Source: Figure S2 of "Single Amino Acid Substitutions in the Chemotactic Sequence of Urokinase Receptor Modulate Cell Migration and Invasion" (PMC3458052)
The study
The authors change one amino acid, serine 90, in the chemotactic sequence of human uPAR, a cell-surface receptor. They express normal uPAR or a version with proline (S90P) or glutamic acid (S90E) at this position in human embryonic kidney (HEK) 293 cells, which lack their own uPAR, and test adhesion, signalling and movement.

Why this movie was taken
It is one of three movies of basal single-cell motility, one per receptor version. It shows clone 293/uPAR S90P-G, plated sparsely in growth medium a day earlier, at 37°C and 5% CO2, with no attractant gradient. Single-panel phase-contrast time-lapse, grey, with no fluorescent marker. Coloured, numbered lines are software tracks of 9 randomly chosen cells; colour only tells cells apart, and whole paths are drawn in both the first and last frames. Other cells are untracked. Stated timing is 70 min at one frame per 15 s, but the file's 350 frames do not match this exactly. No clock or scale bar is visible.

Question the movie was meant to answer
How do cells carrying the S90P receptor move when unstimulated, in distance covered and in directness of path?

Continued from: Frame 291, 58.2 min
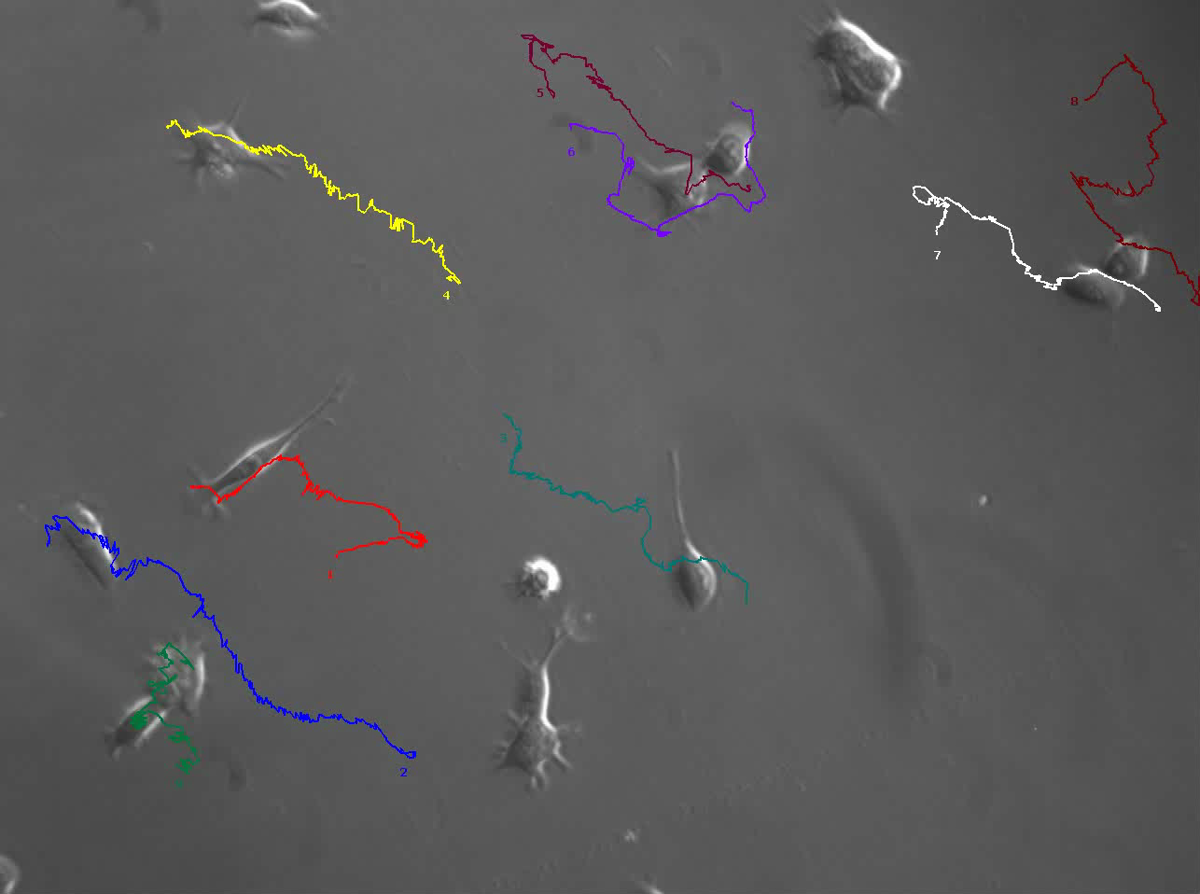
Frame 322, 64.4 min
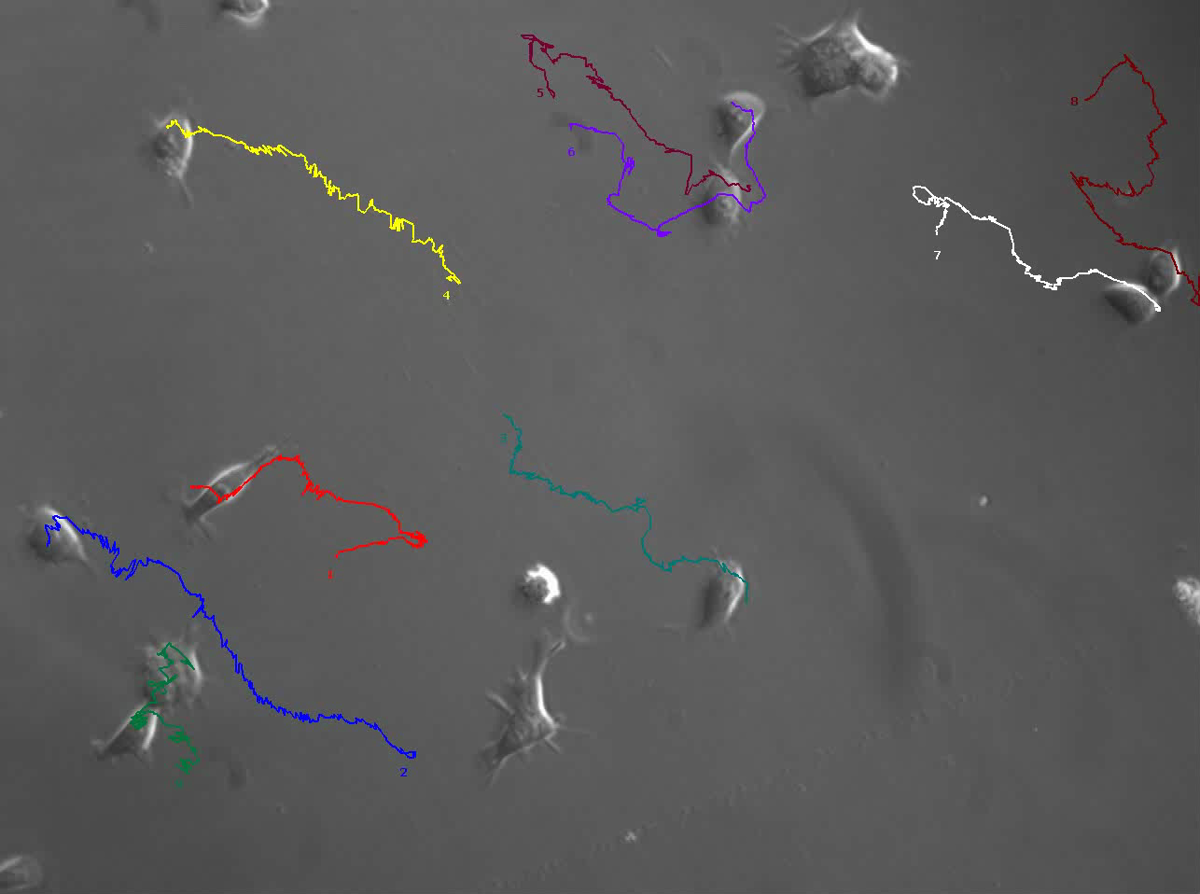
Four cells release their rears at different speeds. Cell 4, which had been spreading spikes with little travel, lets go abruptly: its long process is out at 59.2 min and gone by 59.6 min, and the body gathers at the route's end, then puts out a new thin process at a different site. Cell 3's last tail shortens over several minutes, mostly from 61.4 to 63.4 min, as its body advances, confirming it was the main remaining drag. Cell 1's tail holds until about 63.2 min, then much of it is drawn in within a minute and the rest more slowly, yet the front gains little. Cell 2 draws its rear into a long thin tail up to about 63.8 min, then pulls most of it in by 64.4 min, turning from a spindle into a compact cell. Actomyosin pull probably supplies the force in all four, with adhesion strength setting the timing.

Cell 5 drops its corners between 60.2 and 61.8 min and moves on compactly beneath cell 6, while cell 6 advances away with a narrow rear still close to it. Contact repulsion is possible, but cells 7 and 8 keep travelling side by side.

Cell 9's lower lobe extends separately from the spiky upper one, strengthening the suspicion of two overlapping cells.

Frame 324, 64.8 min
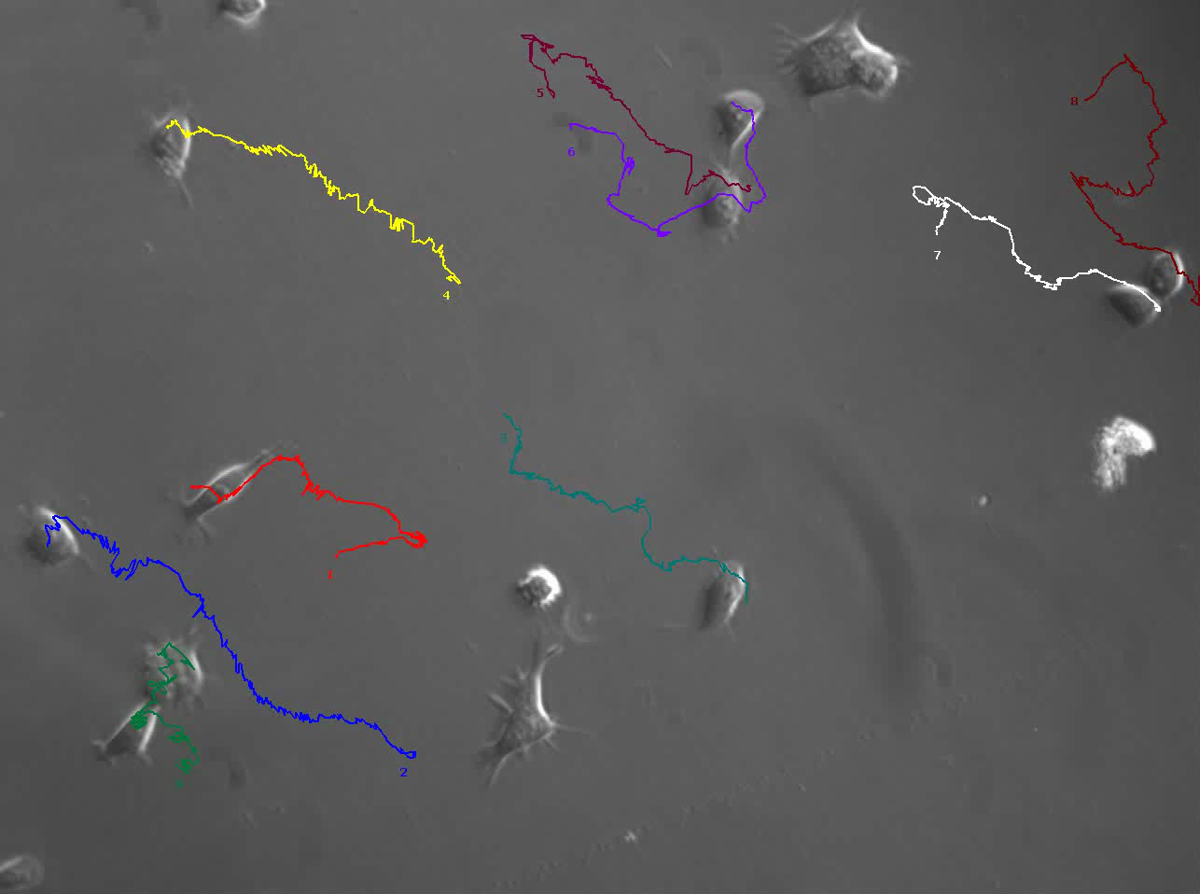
The attached cells barely advance in these roughly 25 seconds, as in the earlier short intervals. Cell 4 keeps its new thin process, cell 1 stays a spindle as its tail remnant shortens slightly, and cells 7 and 8 remain side by side without recoil, so their adhesions are still holding on this timescale.

Cell 2 is the clearest exception: the short remnant of its released tail draws in further and the body rounds up, as expected when actomyosin gathers in a rear that has lost its hold.

The only fast mover is a bright, granular clump that enters below cells 7 and 8 and covers several cell widths, whereas attached cells need minutes for one. It is probably a detached or dying cell, or an aggregate of cell remains, carried by the medium and turning as it drifts. It touches no tracked cell, and its motion says nothing about uPAR-driven crawling.

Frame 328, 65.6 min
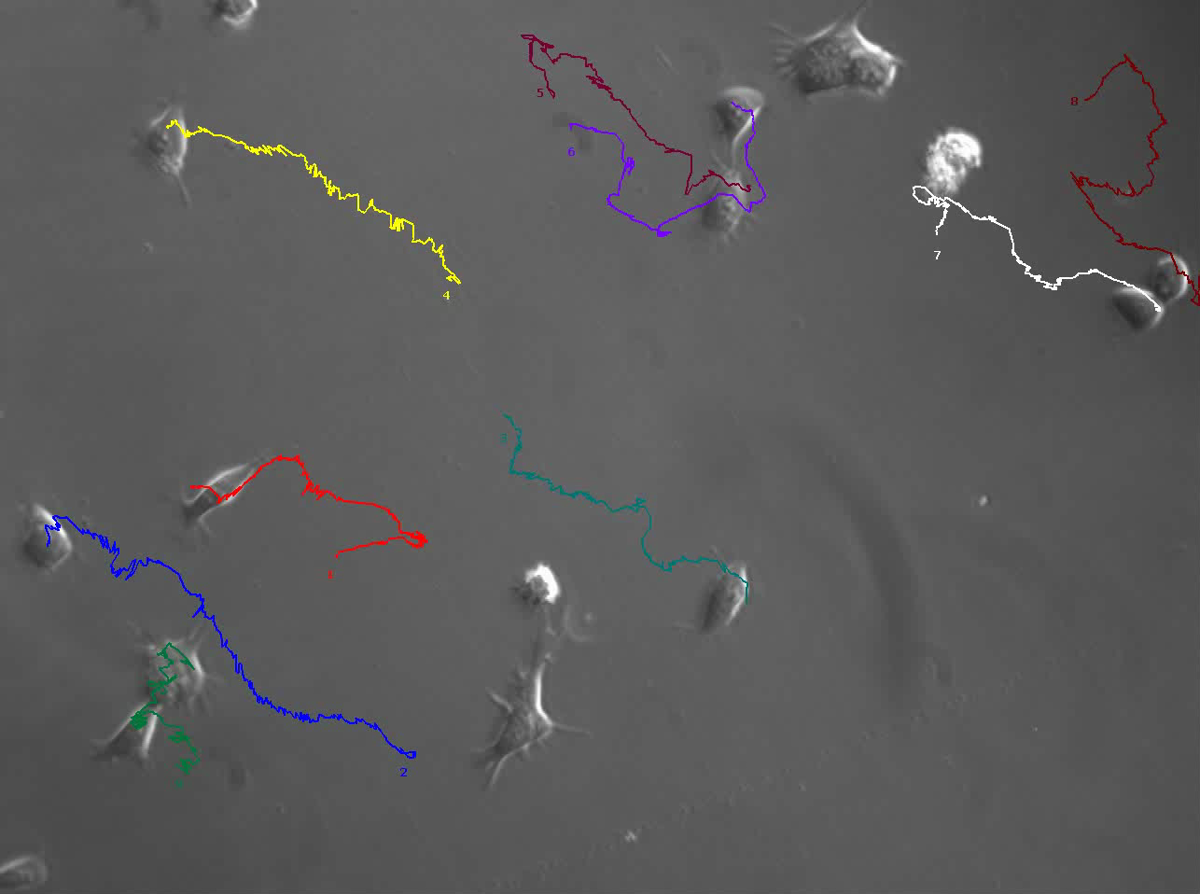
The crawling cells make at most small advances in this interval of under a minute, so their adhesions largely hold. Cell 2 completes its rear release: the last stub of its tail disappears and the body gathers closer to its route's end, probably as actomyosin pulls in the freed margin. Cell 1's upper rear tip also looks a little shorter, while cells 7 and 8 edge forward together without recoil. Cell 6 keeps its narrow rear drawn out toward cell 5, so their separation is still incomplete.

The granular clump travels several cell widths across empty substrate, turning as it goes, and passes over ground that cell 7 crossed earlier. It shows no spreading or attachment, which supports passive drift in the medium. Cells 7 and 8 do not visibly react to it.

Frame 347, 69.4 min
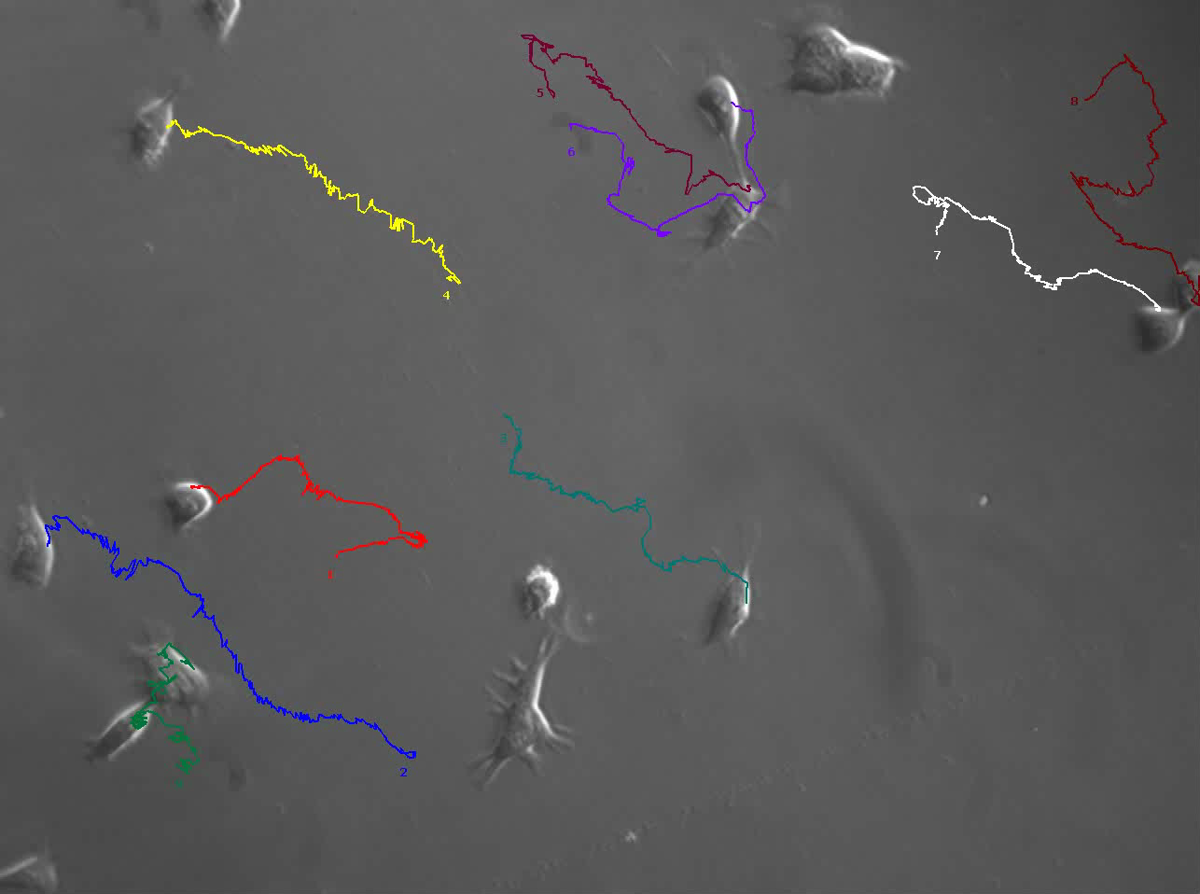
Cell 1 finishes its rear release: its upper tail draws in mostly between 66.2 and 67.4 min, turning the spindle into a compact crescent at the route's end. Actomyosin contraction probably pulled in the last weakly held rear adhesions. Cell 4 also loses its thin lower process as its body edges forward.

Cell 6 is at the opposite phase. Its body narrows to a teardrop and moves away while the rear stays drawn out to cell 5, which grows new spikes. The strand could be held by the substrate or by cell 5 itself, so they have not cleanly separated. Cells 7 and 8 now look tethered too: as both advance and cell 8 starts to leave view, the corner of cell 7 facing it is pulled into a narrow neck, so they probably adhere where they touch. Cell 2, recently compact, lengthens across its route, and cell 3 regrows a fine upper process, probably by renewed actin assembly.

Cell 9's lower part narrows and extends away from the upper, further favouring two cells. To the end, then, unstimulated S90P cells repeat extension, holding and release on independent schedules and headings; whether S90P alters this needs the other clones.

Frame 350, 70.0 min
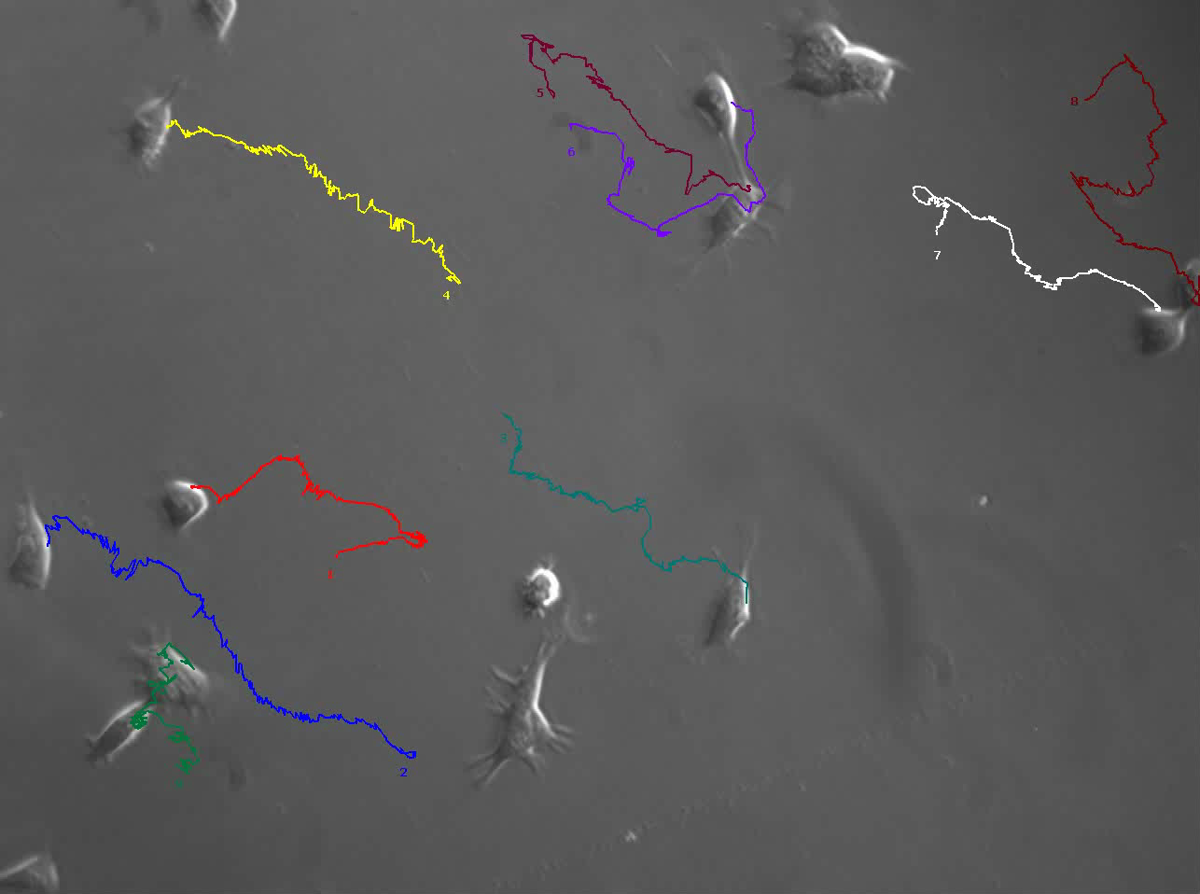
The cells end the recording mid-cycle: over this last half minute or so their adhesions hold, and no cell completes a step or a release. Cells 2 and 4 keep their upper processes out with no clear growth, and cell 1 stays compact. Cell 6 keeps its narrow rear drawn out to cell 5, and cell 7 keeps its neck to cell 8, so neither pair has separated. The rounded, untracked cell's short projections come and go without any trend, so its cortex is still active although the cell does not spread or travel.

The completed paths show that unstimulated S90P cells crawl without a shared heading, and vary widely: cells 2, 3 and 4 travel far and fairly directly, cells 6 and 8 turn sharply, cell 1 reverses and cell 9 stays local. Cell 9's track may follow two overlapping cells, so it is weak evidence for low motility. Whether this pattern reflects S90P still requires the other receptor versions.

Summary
These HEK 293 cells crawl without a gradient by repeated extension, holding and release. A front advances, rear adhesions hold and the body draws out a tail, which then lets go. Actomyosin contraction probably supplies the pull, but neither it nor uPAR signalling is visible here. The fastest rear releases took about half a minute (cell 1 at 1.4–2.0 min, cell 4 at 59.2–59.6 min, cell 2 at 63.8–64.4 min). Slower ones took two minutes or more (cell 1 from 31.9 min, cell 3 from 61.4 min). Release produced travel mainly when the cell already had a productive front: cell 3's fed forward movement at about 17 min, whereas cell 9 moved little when a strand, probably shared with a neighbour, parted at 4.8–5.0 min. Cell 1 reversed between about 18 and 34 min by losing one set of adhesions and moving toward the opposite end. Cells 2, 4 and 8 also advanced while compact, so a long tail is not always present, although cell 2 dragged and released several. Headings and cycles stayed unsynchronised, and cells were still mid-cycle at 70 min.

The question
Largely, in relative terms. Unstimulated S90P cells are motile but variable. Cells 2, 4 and 3 finish roughly six to eight body widths from their starts along fairly direct routes; cell 7 goes nearly five, also fairly directly. Cells 5, 6 and 8 turn sharply, cell 1 reverses (26.1 and 34.3 min) and cell 9 stays local. There is no shared heading, so directness belongs to individual cells. The companion recordings show the same optical marks, so the scale is probably the same. There, wild-type tracks span about as much ground (median about 5.5 body widths for both), but wander more: track span is about 0.7 of smoothed path length for S90P and 0.5 for wild type. S90E tracks span under two. This suggests that S90P keeps motility and perhaps straightens it, while S90E cells stay local. It remains tentative: one field per clone, 9 to 12 tracks, overlapping S90P and wild-type ranges, and more cell contacts in the S90E field. Absolute speed cannot be given without a scale bar and exact timing. Movement alone does not show uPAR signalling, since uPAR-negative 293 cells also migrate toward serum (PMC3897705).

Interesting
Touching cells tend to stay linked. Cells 7 and 8 travel side by side from about 55 min and end joined by a narrow neck, and cell 6 leaves cell 5 with a strand between them (64–70 min). The same pair began joined by a strand that parted at about 1 min. Neighbours may adhere rather than repel. Confidence is low, with two pairs. Test: membrane labels, cadherin staining and many scored collisions.

An untracked, many-armed object below cell 3 pinches from about 15 min into two unequal rounded parts, which separate by 28.7 min. The lower re-spreads by 58 min, after briefly forming two lobes itself, while the upper stays small, rounded and nearly stationary to 70 min. The lack of rounding beforehand and the unequal parts favour two overlapping cells, one of them perhaps dying or mitotic, over division. The separation is clear; its cause is uncertain. Test: histone and death reporters, with earlier imaging.

Tail-release speed varies, even within cell 1. Adhesion turnover may limit stepping. The variation is fairly clear; the mechanism is a guess. Test: paxillin imaging, ROCK or integrin inhibition, across all three clones.

